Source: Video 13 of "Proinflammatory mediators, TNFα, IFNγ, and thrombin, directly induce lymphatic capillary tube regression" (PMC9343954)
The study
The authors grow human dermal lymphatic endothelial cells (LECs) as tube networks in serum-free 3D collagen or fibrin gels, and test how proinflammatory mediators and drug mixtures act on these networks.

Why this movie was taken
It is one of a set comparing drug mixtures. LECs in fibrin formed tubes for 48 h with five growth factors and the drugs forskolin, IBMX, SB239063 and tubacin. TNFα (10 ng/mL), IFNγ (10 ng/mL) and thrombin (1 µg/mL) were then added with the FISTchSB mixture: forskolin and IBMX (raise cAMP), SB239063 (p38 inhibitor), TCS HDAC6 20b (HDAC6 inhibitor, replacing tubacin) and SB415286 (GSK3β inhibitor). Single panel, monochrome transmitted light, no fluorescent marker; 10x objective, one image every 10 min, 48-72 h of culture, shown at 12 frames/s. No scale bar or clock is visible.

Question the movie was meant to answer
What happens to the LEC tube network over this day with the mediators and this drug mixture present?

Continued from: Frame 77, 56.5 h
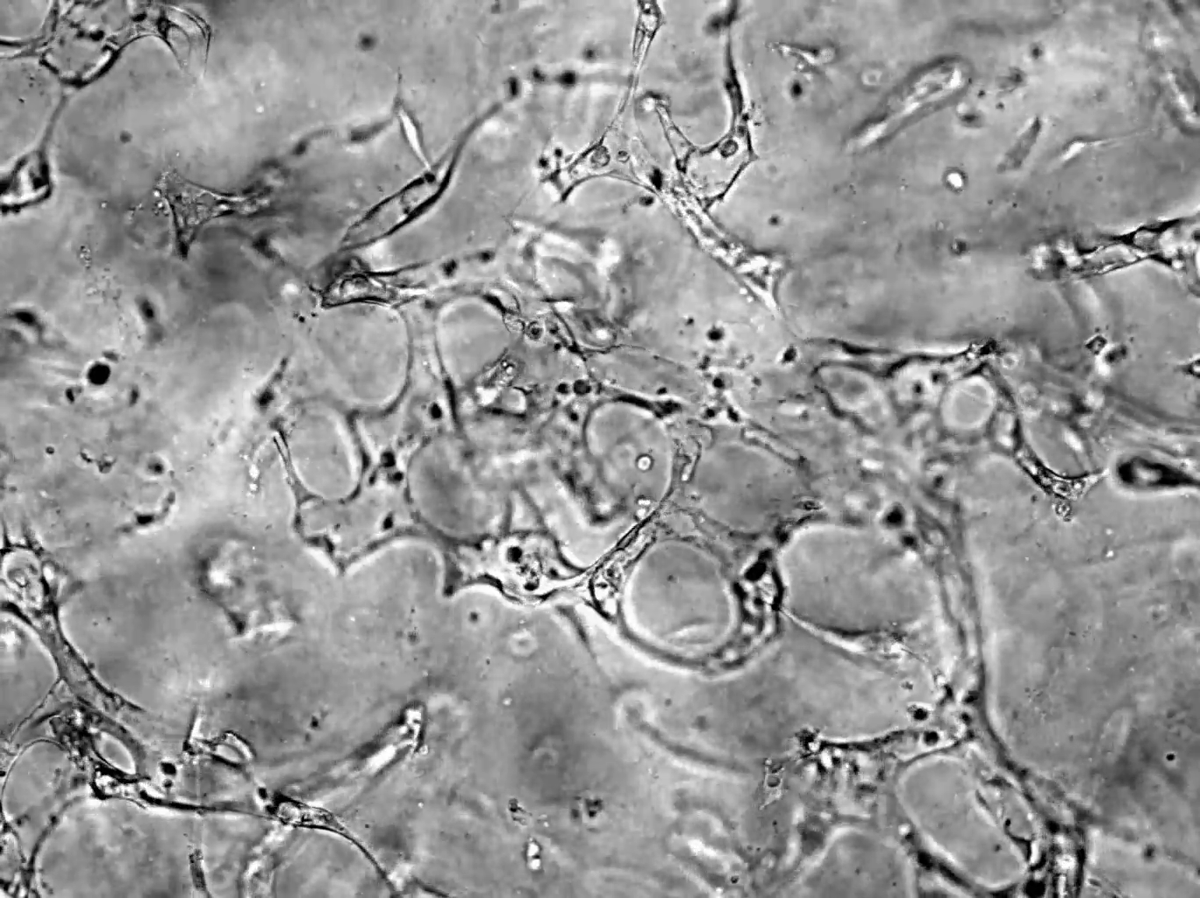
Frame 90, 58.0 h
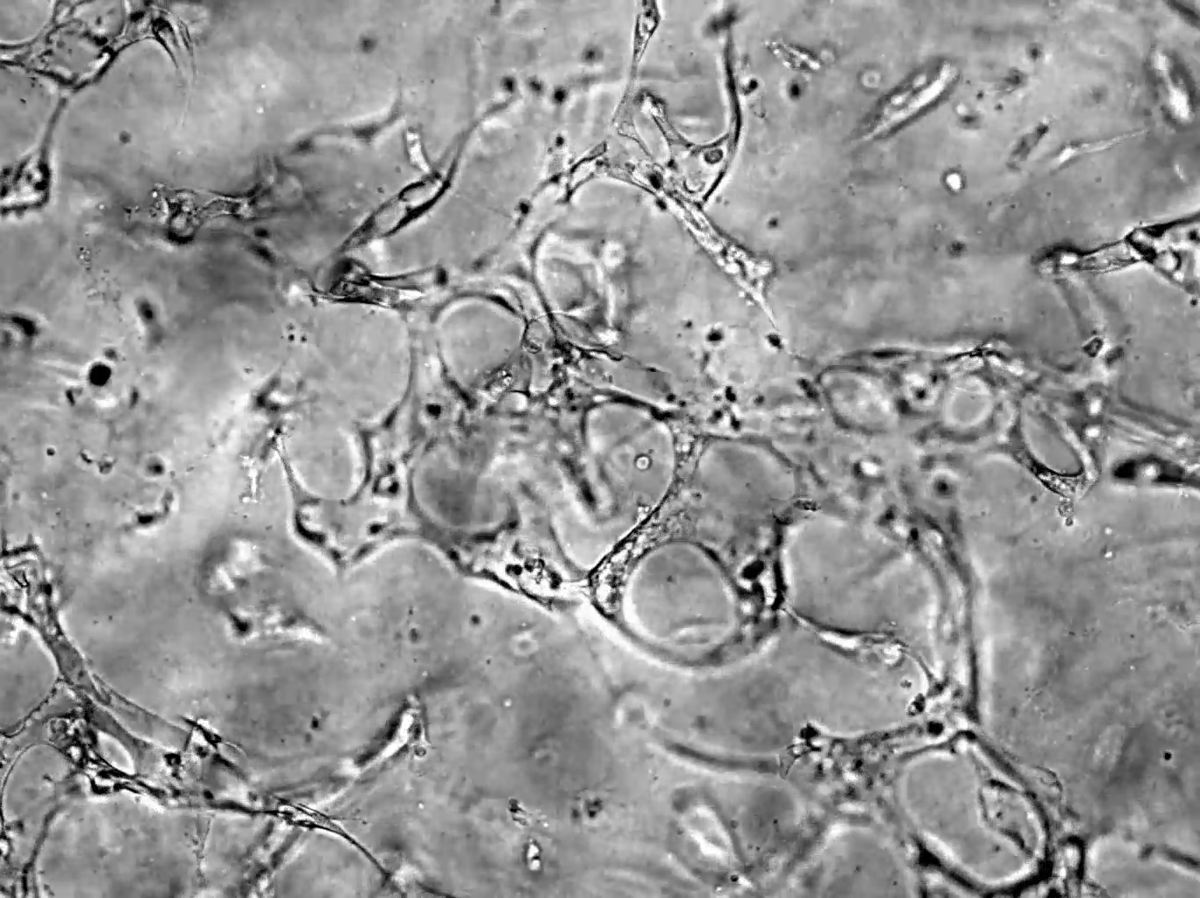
The lymphatic endothelial cells are now mostly strengthening their connections. In the core, the thin diagonal strand and the separate process beside its upper end merge by about 57.2 h, and by 58.0 h they form a thicker, vesicle-filled band from the central hub to the upper ovals. Thickening after first contact fits cell bodies or cytoplasm moving into a link that has gained stable adhesion, probably with junctions forming. The arm inside the large oval keeps its new contact with the right trunk as a clear, curved but still slender bridge. At the right, cells close an open V-shaped border into a narrow oval.

Tension persists: a pointed spur left of the hub pulls in by about 57.2 h, straightening the lower border. At the upper left, the spread triangular cell compacts and the spindle-shaped cell shortens, yet a fine thread still ties it to the hub, so that rebuilt connection is stretched rather than lost. The trunk from the upper-right junction likewise hangs on to the right-hand network by a thread past a dark body. A faint strand descends leftward from the same junction, but focus may exaggerate its appearance.

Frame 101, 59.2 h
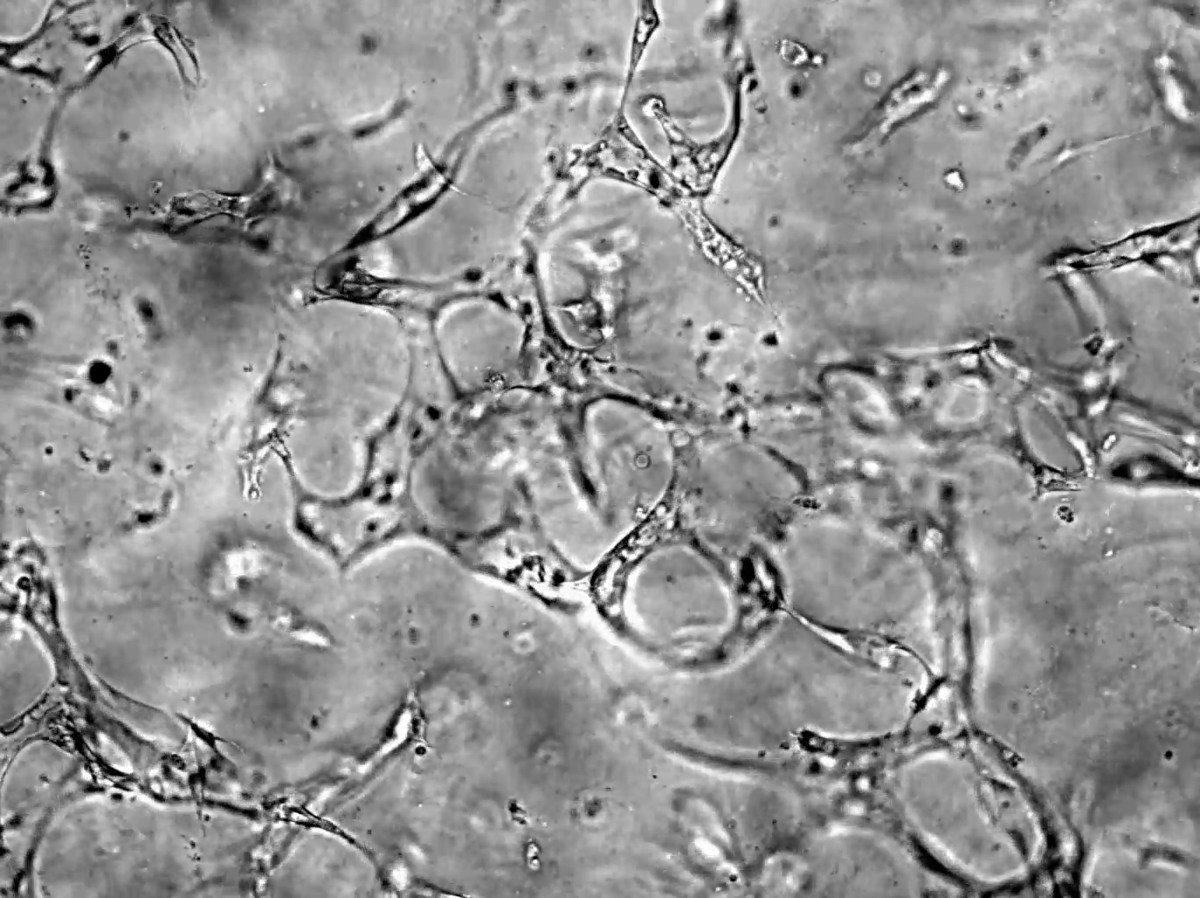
The lymphatic endothelial cells are reshaping the central core while keeping it enclosed. From about 58.5 h, cells below the small upper oval form a continuous arched border that is clear by 58.8 h, while those on its right gather into a denser junction. This fits spreading along neighbours and new contacts, although a focus shift at 59.2 h sharpens some of these edges.

The diagonal band still holds, but its upper end thins to a strand while its vesicle-filled part stays near the lower central oval, so its thickening is uneven and cytoplasm probably moves along it. The bridge inside the large oval persists too, straighter and more slender, as if under tension.

At the left edge, a cell sends a slender process upward along the gap left by the lost wall, but has not bridged it. The trunk from the upper-right junction instead loses its last thread to the right-hand network by about 58.8 h, and its end shortens and broadens behind a fine leading process. So repair and retraction still coexist about 11 h into exposure.

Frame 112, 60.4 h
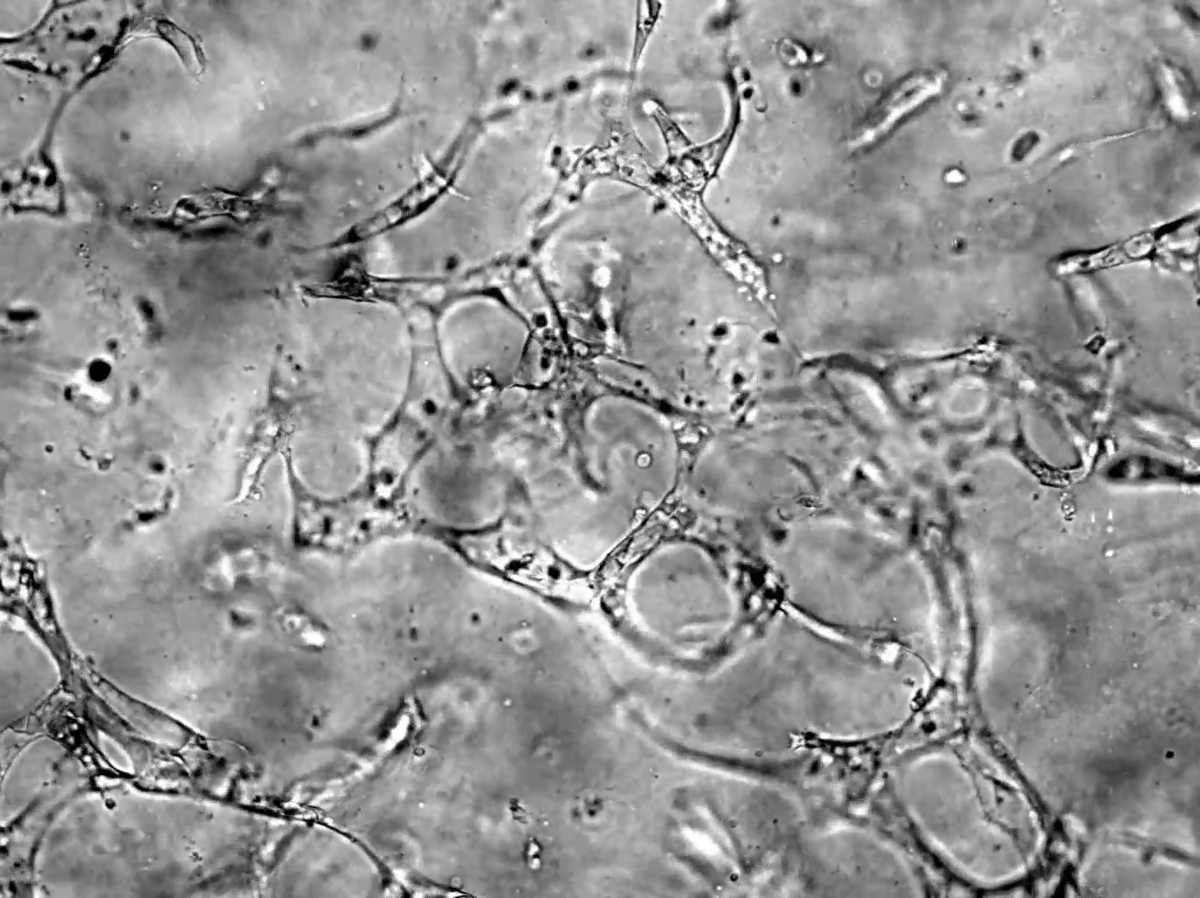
The lymphatic endothelial cells are regaining contacts in the core while tension clears unsupported edges. The broad tip from the upper-right junction, last seen shortening, sends a fine process toward the network below; by about 59.7–59.9 h it meets the corner of the right-hand wall, restoring the link lost an hour earlier, and the line persists at 60.4 h. Actin-driven protrusion probably made this contact, but whether a junction formed is unclear.

The diagonal band persists, and its upper end, which had thinned to a strand, regains a broad, vesicle-filled node, supporting the idea that cytoplasm shifts along it.

Cells straighten the border left of the hub as its pointed spur draws in by about 60.2 h, consistent with actomyosin pulling. The bridge inside the large oval keeps its contact with the trunk, but its distal part narrows to a thread beyond a compact bright swelling. At the upper-left hub, the ascending strand's lower end pulls away, and the strand entering the top junction fades, though focus may contribute to both.

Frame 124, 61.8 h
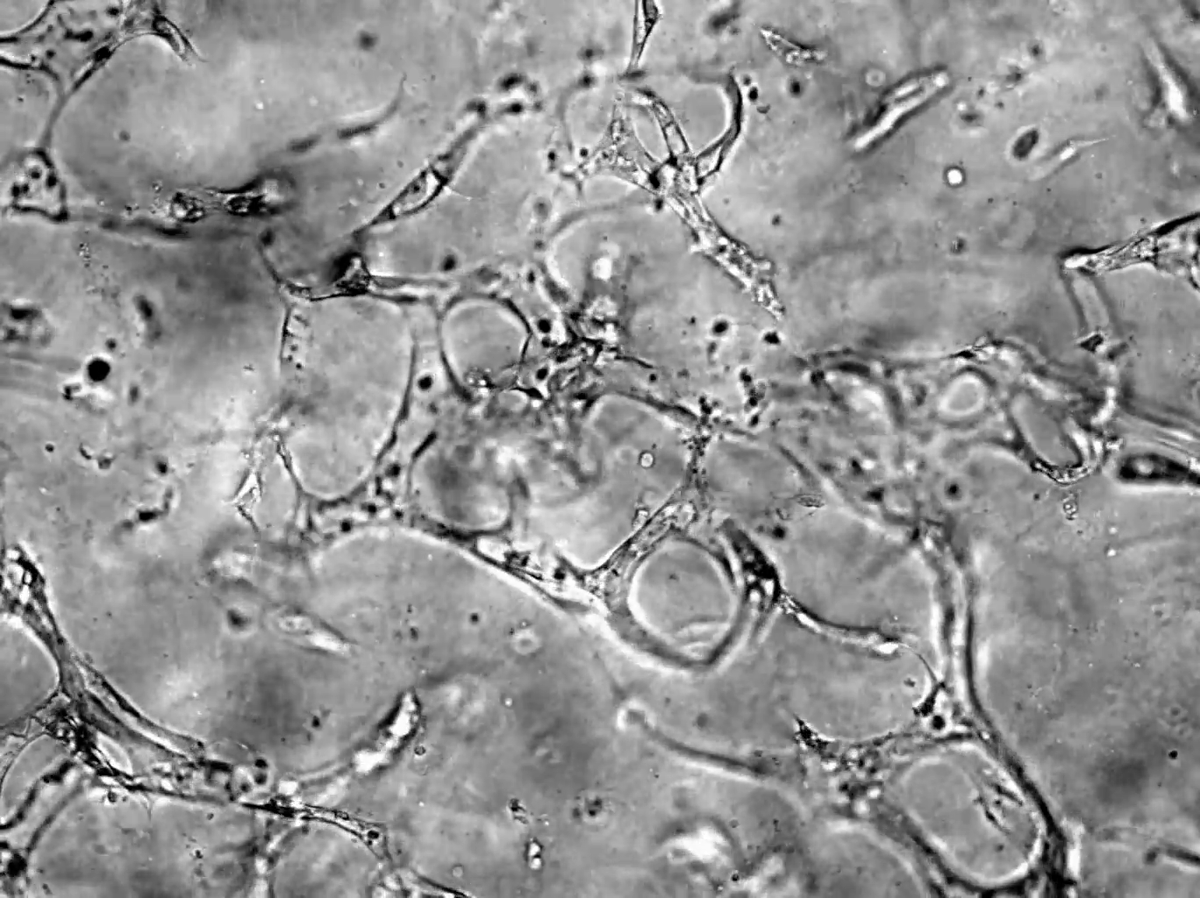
The lymphatic endothelial cells rebuild a wall they had lost five hours earlier. Along the open side of the upper-left oval, a fine line becomes visible by 60.9–61.1 h in the gap that the slender process had not bridged. By 61.8 h it is a beaded strand joined to the hub wall, largely re-enclosing the oval. This fits actin-driven protrusion meeting a neighbour, perhaps along fibrin or retraction fibres left by the old wall; in blood endothelial cultures, tube-forming cells cut matrix-free tunnels along which they can later move and remodel (PMC9441561), and such a track could serve here. Focus affects how clearly the wall shows, and its thinness suggests a new contact rather than a mature tube wall.

Other links remain provisional. The tip from the upper-right junction keeps its contact with the right-hand network until about 61.1 h, but by 61.8 h ends bluntly in open gel. The upper end of the diagonal band narrows to a granular strand once more, supporting shifting cytoplasm rather than steady strengthening. The ascending strand loses its visible top link by 61.8 h, while its lower end swings close to the dark hub cell. About 14 h into exposure, repair still accompanies loss.

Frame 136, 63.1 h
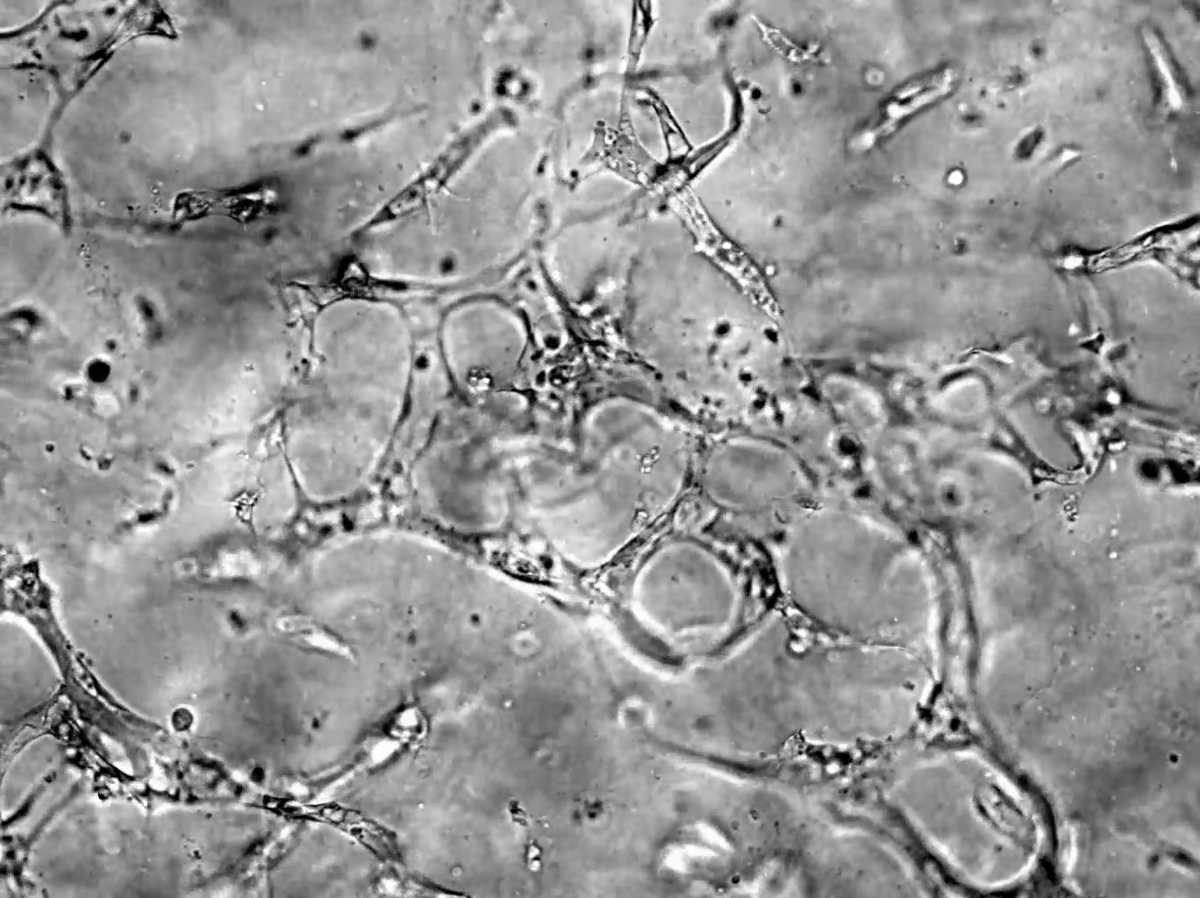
The lymphatic endothelial cells are subdividing the core with a new wall. Beside the diagonal band, they draw a fine line across the lower side of an open space by 62.2-62.5 h, and by 62.7 h it closes off a small oval. Just below, the dark cell on the lower central oval's shoulder, blunt-ended at 61.8 h, spreads into a vesicle-rich arch that meets the band. Both fit protrusion along neighbours followed by new contact.

Material for the arch may come partly from the bridge to the right trunk: its thick part shortens toward this cell from 62.2 h, leaving only a thread to the trunk. That would be retraction with the distal adhesion still holding.

The upper-right tip sends another fine process, which seems to touch the network corner by 63.1 h. At the upper left, the short strand rising from the hub draws down to a dark-tipped stub by 62.3 h and is lost from view by 63.1 h, while the rebuilt wall persists. A rounded body emerging from the lower-left trunk from about 62.7 h could be a dying cell, but its fate is unclear.

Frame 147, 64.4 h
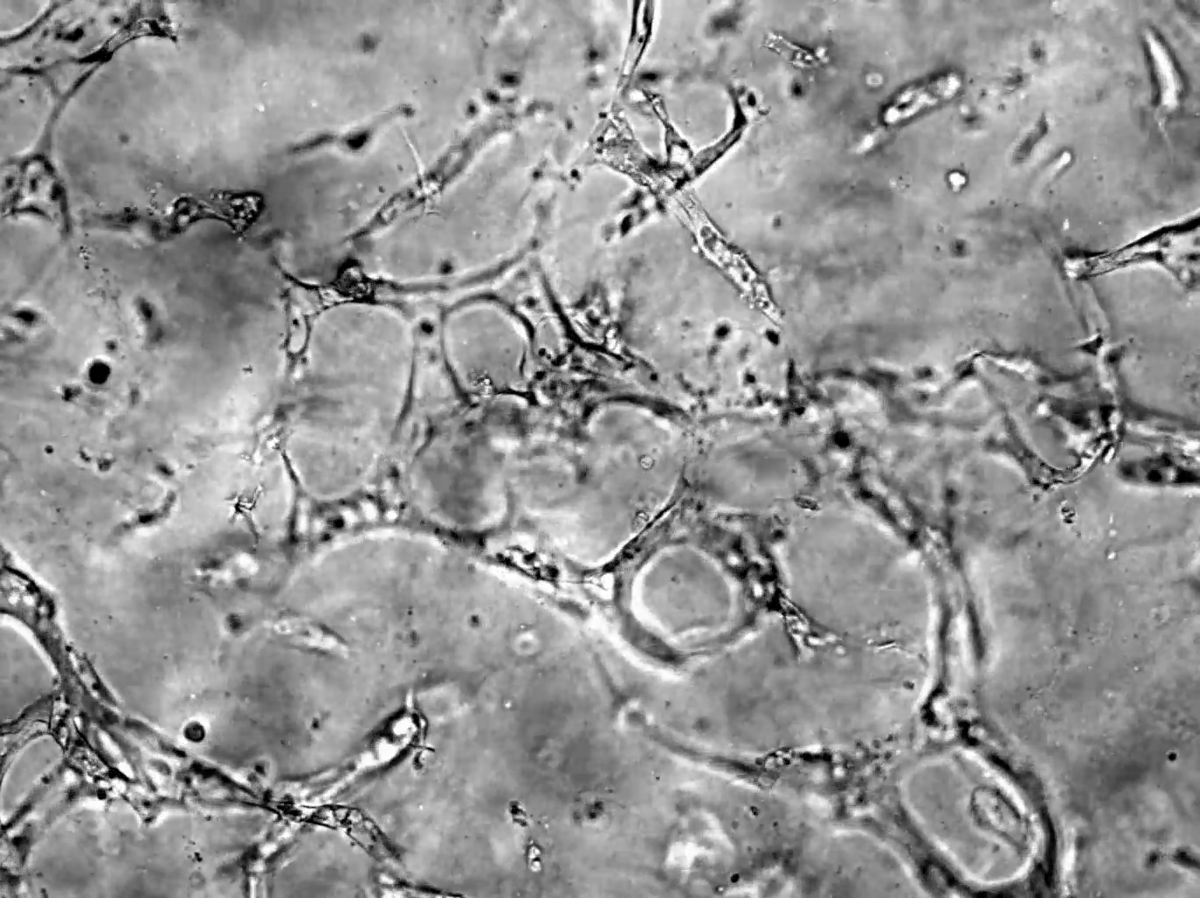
The lymphatic endothelial cells lose several bridges this hour, with release again preceding shortening. At the upper-right junction, the arm reaching left toward the upper ovals still spans the gap at 63.3 h. By 63.5 h it is a frayed stub, which then compacts into a dark, beaded projection, as expected if adhesion failed and actomyosin pulled the free end back. The bridge from the lower central oval also loses its thread to the right trunk, leaving a ragged stump near the arch and a small remnant in the gel; the distal adhesion I thought was holding has not lasted. The upper-right tip again ends blindly.

The newly closed small oval is unstable too: its left wall becomes granular and its lower border indistinct, while a straighter, probably taut strand crosses above.

The lower central oval stays enclosed, and the rebuilt upper-left wall persists and looks thicker. Below the hub, the curved strand seems to regain a fine link by 63.9 h, though focus may contribute. The rounded body beside the lower-left trunk stays separate, without visible fragmentation.

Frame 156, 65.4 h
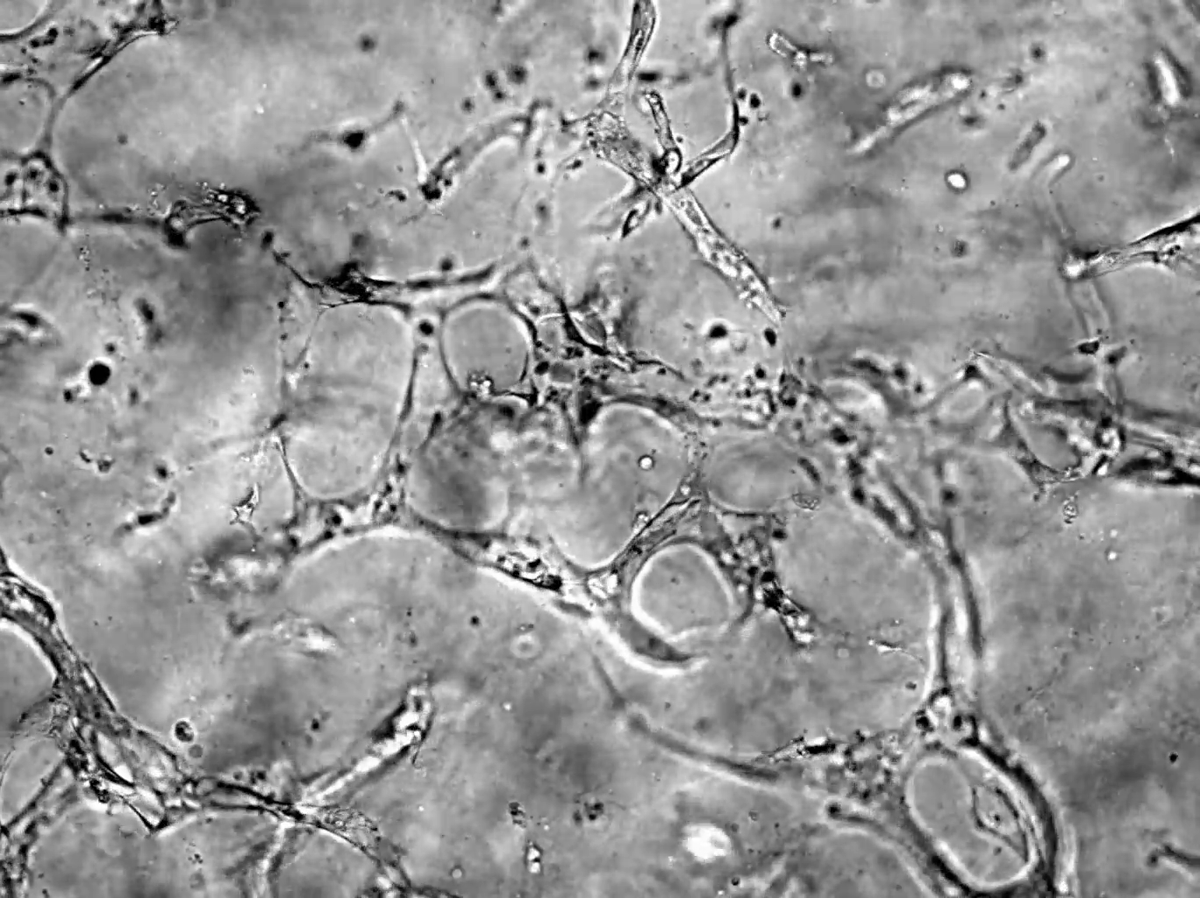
The lymphatic endothelial cells are losing tension-bearing contacts even in the core, which had been the most durable part. At the upper left, the lower end of the ascending strand stretches into a fine taper toward the dark hub cell until 65.0 h, then within a single imaging interval, by 65.1 h, snaps back into a compact dark knob with a few granules left along its former path. The sudden shortening after extension suggests that its tip adhesion failed under actomyosin pull. The rebuilt upper-left wall thins from about 64.7 h to a faint line, so its earlier thickening was not lasting maturation.

The lower central oval, enclosed until now, thins along its lower right from about 64.8 h and seems open there by 65.4 h, its lower wall ending in a tapered point; focus may exaggerate the gap. Cells above it meanwhile spread into a broader web.

Protrusion continues: the curved upper-right arm of the upper-right junction thins and lengthens upward to a dark body by 65.4 h, probably redistributing its cytoplasm as it extends.

